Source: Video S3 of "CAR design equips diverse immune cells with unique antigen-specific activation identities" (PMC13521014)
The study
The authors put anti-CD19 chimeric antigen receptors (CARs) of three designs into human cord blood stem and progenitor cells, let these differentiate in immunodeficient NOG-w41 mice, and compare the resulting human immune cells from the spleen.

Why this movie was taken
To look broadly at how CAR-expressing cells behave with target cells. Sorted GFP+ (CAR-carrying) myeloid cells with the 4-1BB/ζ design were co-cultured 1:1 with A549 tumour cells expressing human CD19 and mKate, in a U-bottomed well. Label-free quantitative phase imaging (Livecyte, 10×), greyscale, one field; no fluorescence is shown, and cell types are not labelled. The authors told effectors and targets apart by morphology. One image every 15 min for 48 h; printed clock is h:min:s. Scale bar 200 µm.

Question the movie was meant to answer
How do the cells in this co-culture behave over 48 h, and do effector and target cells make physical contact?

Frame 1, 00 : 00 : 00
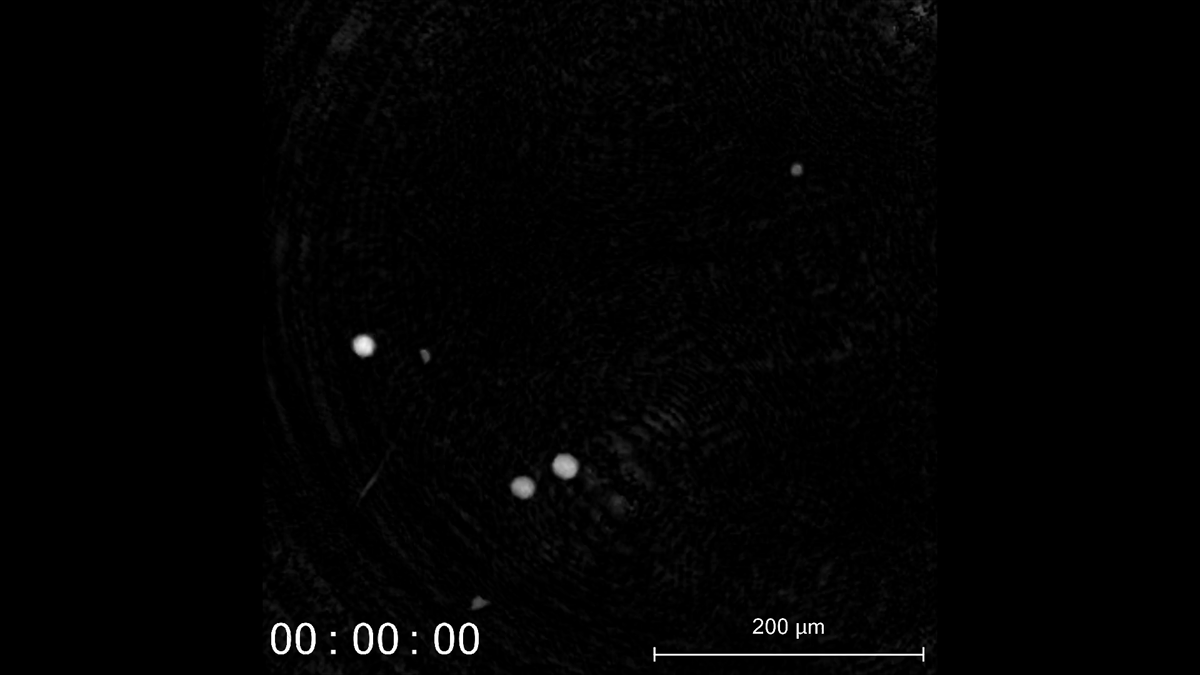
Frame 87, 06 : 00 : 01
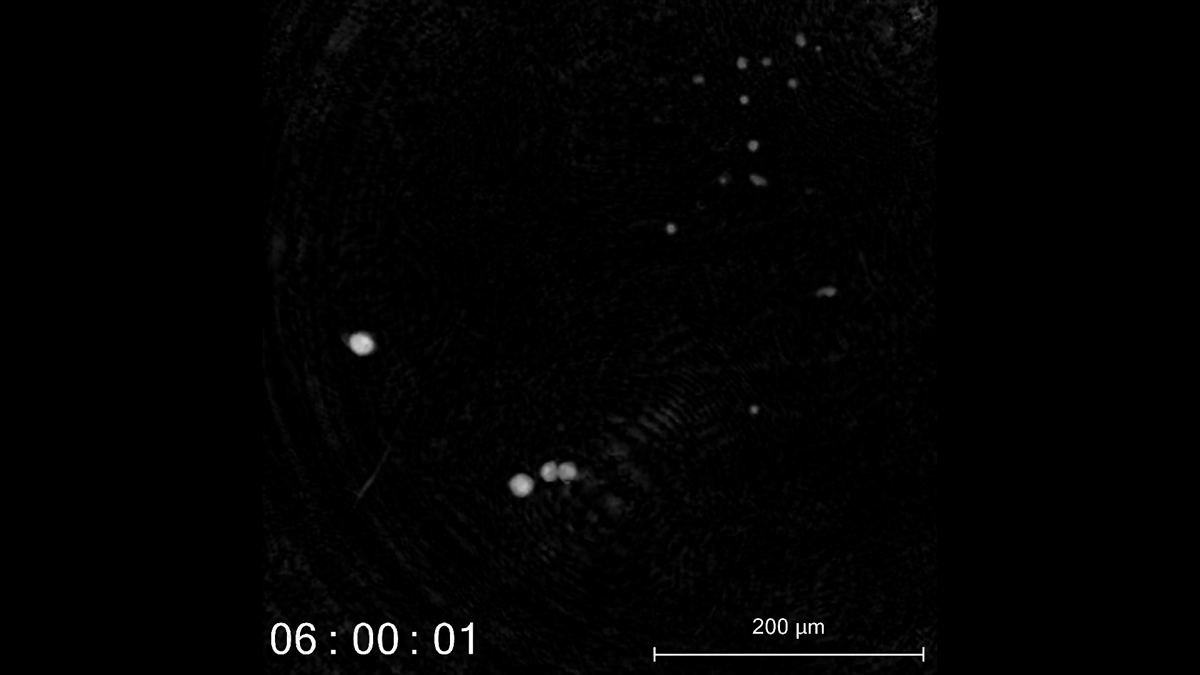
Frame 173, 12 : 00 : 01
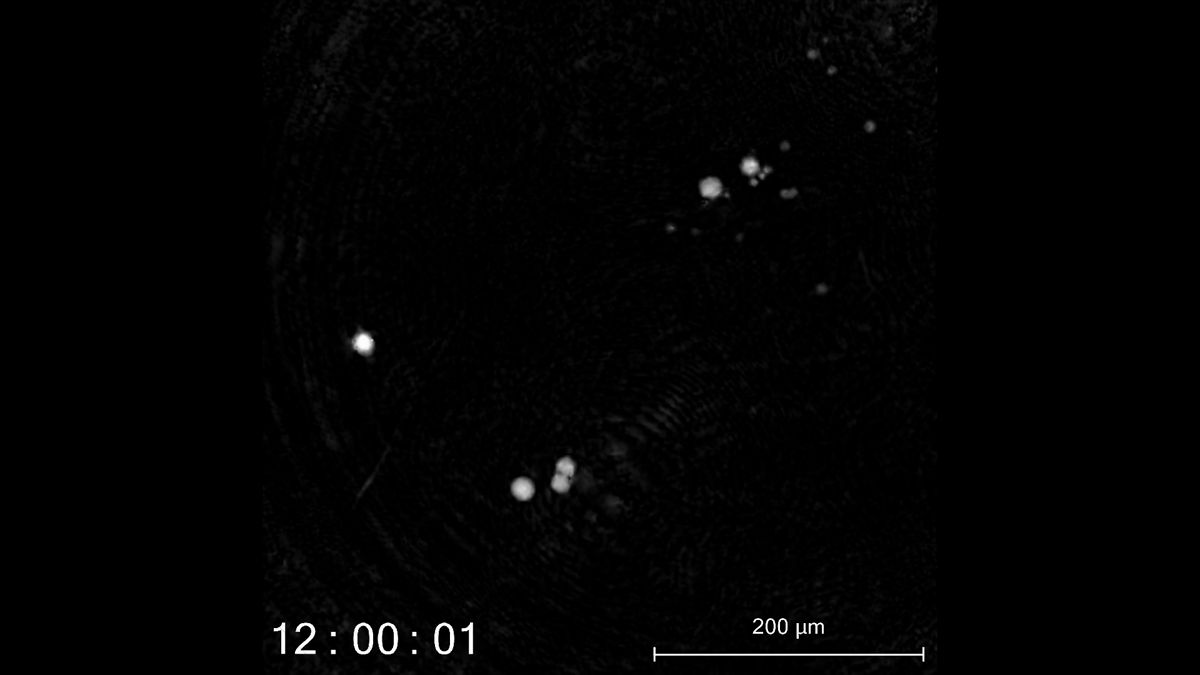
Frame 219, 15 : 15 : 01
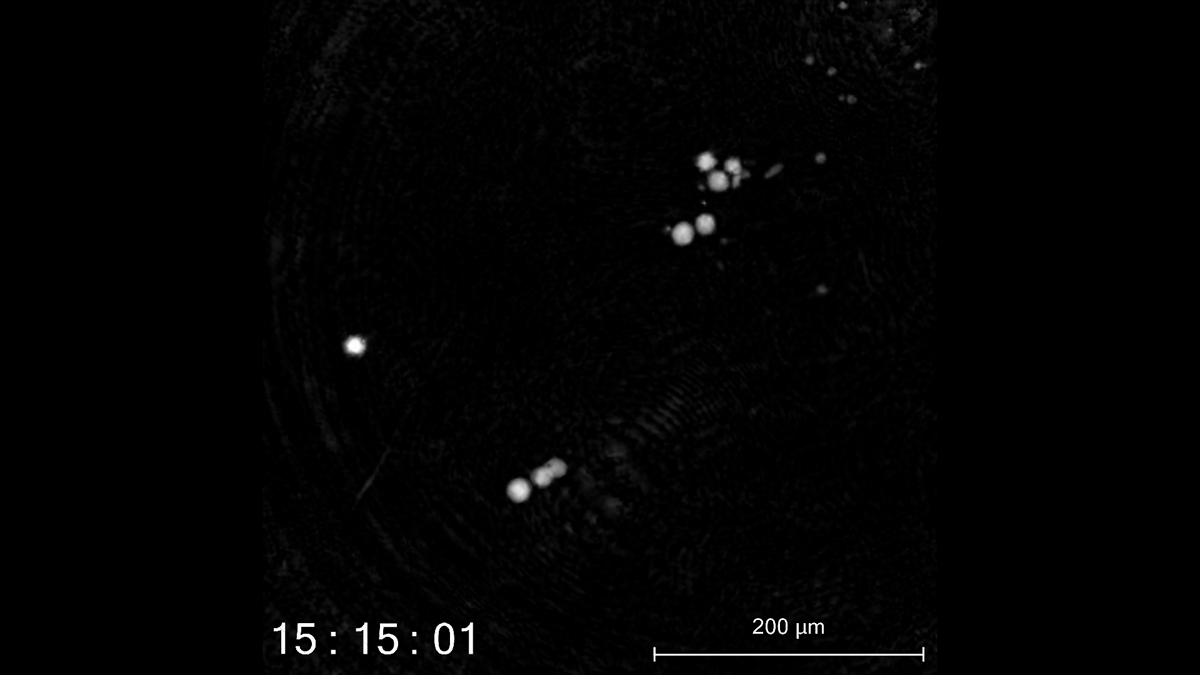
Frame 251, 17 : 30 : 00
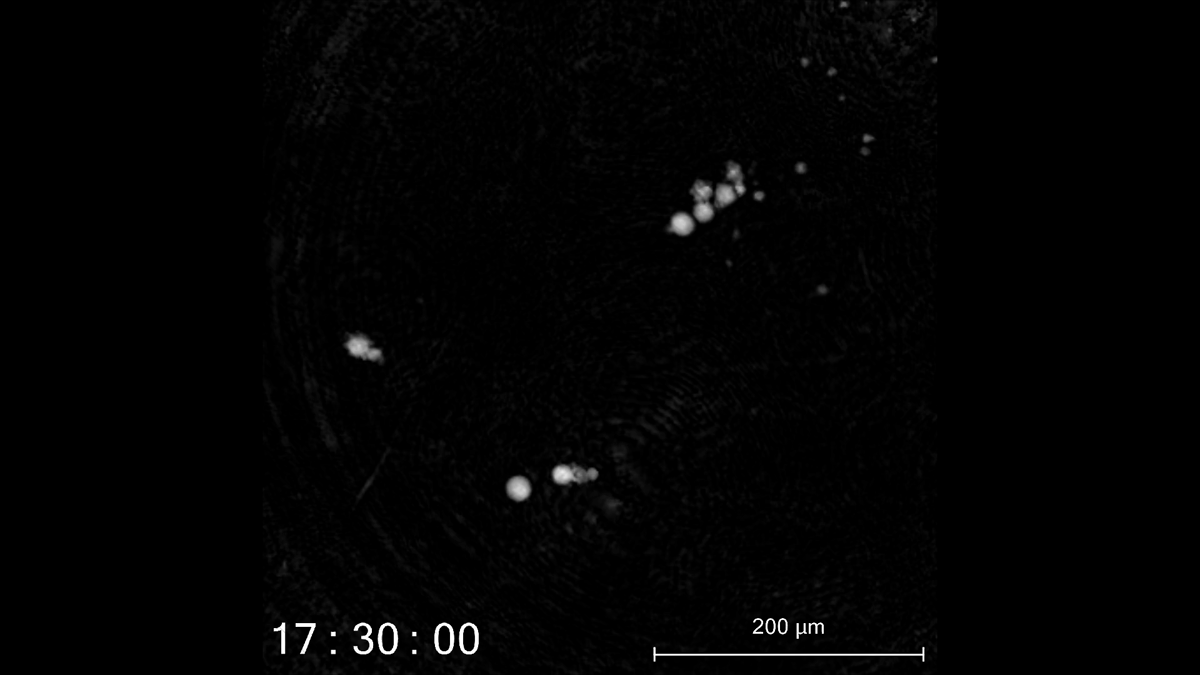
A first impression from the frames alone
Small cells gather, leave together, and some line up later, which a fixed low point does not explain. Seen: at 04:00 about seven small bodies form a loose group. By 06:00-06:45 most small bodies lie roughly 100 µm or more further toward the well's upper edge, while at least two bodies of similar size stay where they had stopped. By 09:30 small bodies form a rough file running back toward the newly arrived targets. Known: passive settling in a U-bottom should end at one low point. Inference: gathering, departure and partial return need either a changing flow (convection, tilt, evaporation) or collective migration of live myeloid cells, with the fixed bodies being adherent or dead. The notes explain convergence by rolling but not the departure. Identities between sampled frames are uncertain.

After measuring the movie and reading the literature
Small cells gather, then all shift one way
In one well, small cells slid to a common spot, then all 11 moving cells that could be followed shifted the same way within about an hour and some later came back, which is most simply a change in liquid flow or balance, though no beads or killed cells were there to prove it.

What cannot be tested comes first: there are no beads, killed cells, GFP or replicate wells, and no mobile tumour-sized body was in view during the departure. The cause is therefore inferred.

What is seen is one well in which small bodies do three things. From 1 to 3.75 h they slide in from all sides: 24 of 24 steps beyond 67 µm point inward, and speed falls toward the centre. No tumour cell is at that spot, so attraction is not needed; rolling down a shallow bowl gives this pattern, although the outermost speed bin, with two steps, is flat.

Then they shift together. Motion turns rightward before 4.5 h, and from 4.5 to 5.5 h 11 of 11 mobile tracked bodies end higher, by 12 to 76 µm; among 26 one-hour windows only this one and its overlapping neighbour pass at fewer than 1 in 3000. Two of the eleven barely moved and then stuck. Bodies about 150 µm away moved the same way. Static marks did not move. A method without tracking supports the shift in two or three intervals, not in all.

The return is weaker. Seven of eight bodies moved down at 7.5-8.5 h, but their directions were not significantly aligned, and only four of nine came clearly closer to the later cluster.

The reader's inference that a fixed low point does not explain this is supported: movement toward it is about zero or slightly outward at 4.5-7 h. For the cause I favour passive displacement by flow or tilt, about 70%. Two large bodies later relaxed exponentially to points near x750,y169 and two more moved toward the cluster, while a fifth did not settle. That suggests gravity's low point, which small bodies had been pushed off. Against this, displacement did not depend on size in seven small bodies. Two bodies began returning before any large body was visible and two only after, so a response to arriving targets is not excluded.

The paper does not describe this motion. It boxes a binding event in this cluster at 11:15 and counts overlap at 12:00-12:30. If bodies reach that spot passively, overlap alone is weak evidence of recognition; this is an inference from one well. Convection moving cells in dishes is known, and immune swarming to a target is known. What remains new is a tracked example, useful mainly as a caution.

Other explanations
Tilt of plate or stage (about 15 of the 70%): a 140 µm shift needs about 2.5 degrees for an assumed well radius of 3.2 mm; nothing similar is seen in S1/S2, which may or may not share the plate.
Collective migration (about 15-20%). For: observed 1-3 µm/min overlaps leukocyte speeds (PMC8152805); some bodies change shape; size-independence does not oppose it. Against: gathering and departure happen with no visible target at either place. The return is mixed: bodies 2 and 14 moved down 15-17 µm between 6.75 and 7.75 h, before the first large body was visible at 7.75 h, but bodies 8 and 12 turned down only afterwards, by 40-45 µm, so arrival of targets is not excluded as a cause for some.
Mixed drift plus crawling by a few (e.g. body 0): plausible, not separated; overlaps both.
Tracking error (about 5% for the departure, higher for the return): the departure is visible by eye but the tracking-free test supports it only in part.
Image drift: excluded.

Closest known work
Nearest: PMC7983807 (opened, passages): cells in a dish are moved by secondary flow, and the authors name meniscus evaporation as causing convection along one direction; same kind of cause, but a 35 mm dish, end-point density, no tracks. PMC6237340 (opened, passages): flow, convection and vessel movement make seeding uneven; no time-lapse reversal. PMC7669268 (opened, passages): T cells, including CAR-T, swarm to cognate tumour masses by chemokines; there a target exists at the goal. PMC8152805 (opened, passages): leukocyte swarms at a fixed particle source; overlapping speeds; mentions reverse migration. Left as new: only the tracked sequence of gathering, common displacement and partial return in one U-bottomed well; the kind of cause is known.

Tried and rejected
A moving sink fitted per 45 min: R² about 0.7 to 3.25 h, 0.41 or less after 4.75 h, so no sink path is claimed. A fixed sink for small bodies: residuals about 20-28 µm per interval for most of 4.5-6.75 h; rate toward x757,y169 is -0.003 at 4.5-6 h and -0.026 at 6-7 h. Size effect among small bodies: none. Coherent return: not established by the polarity test. Tracking-free map correlation: partial support only. Synchronous event in S1/S2: none seen, weak test. Convection searches were mostly irrelevant.

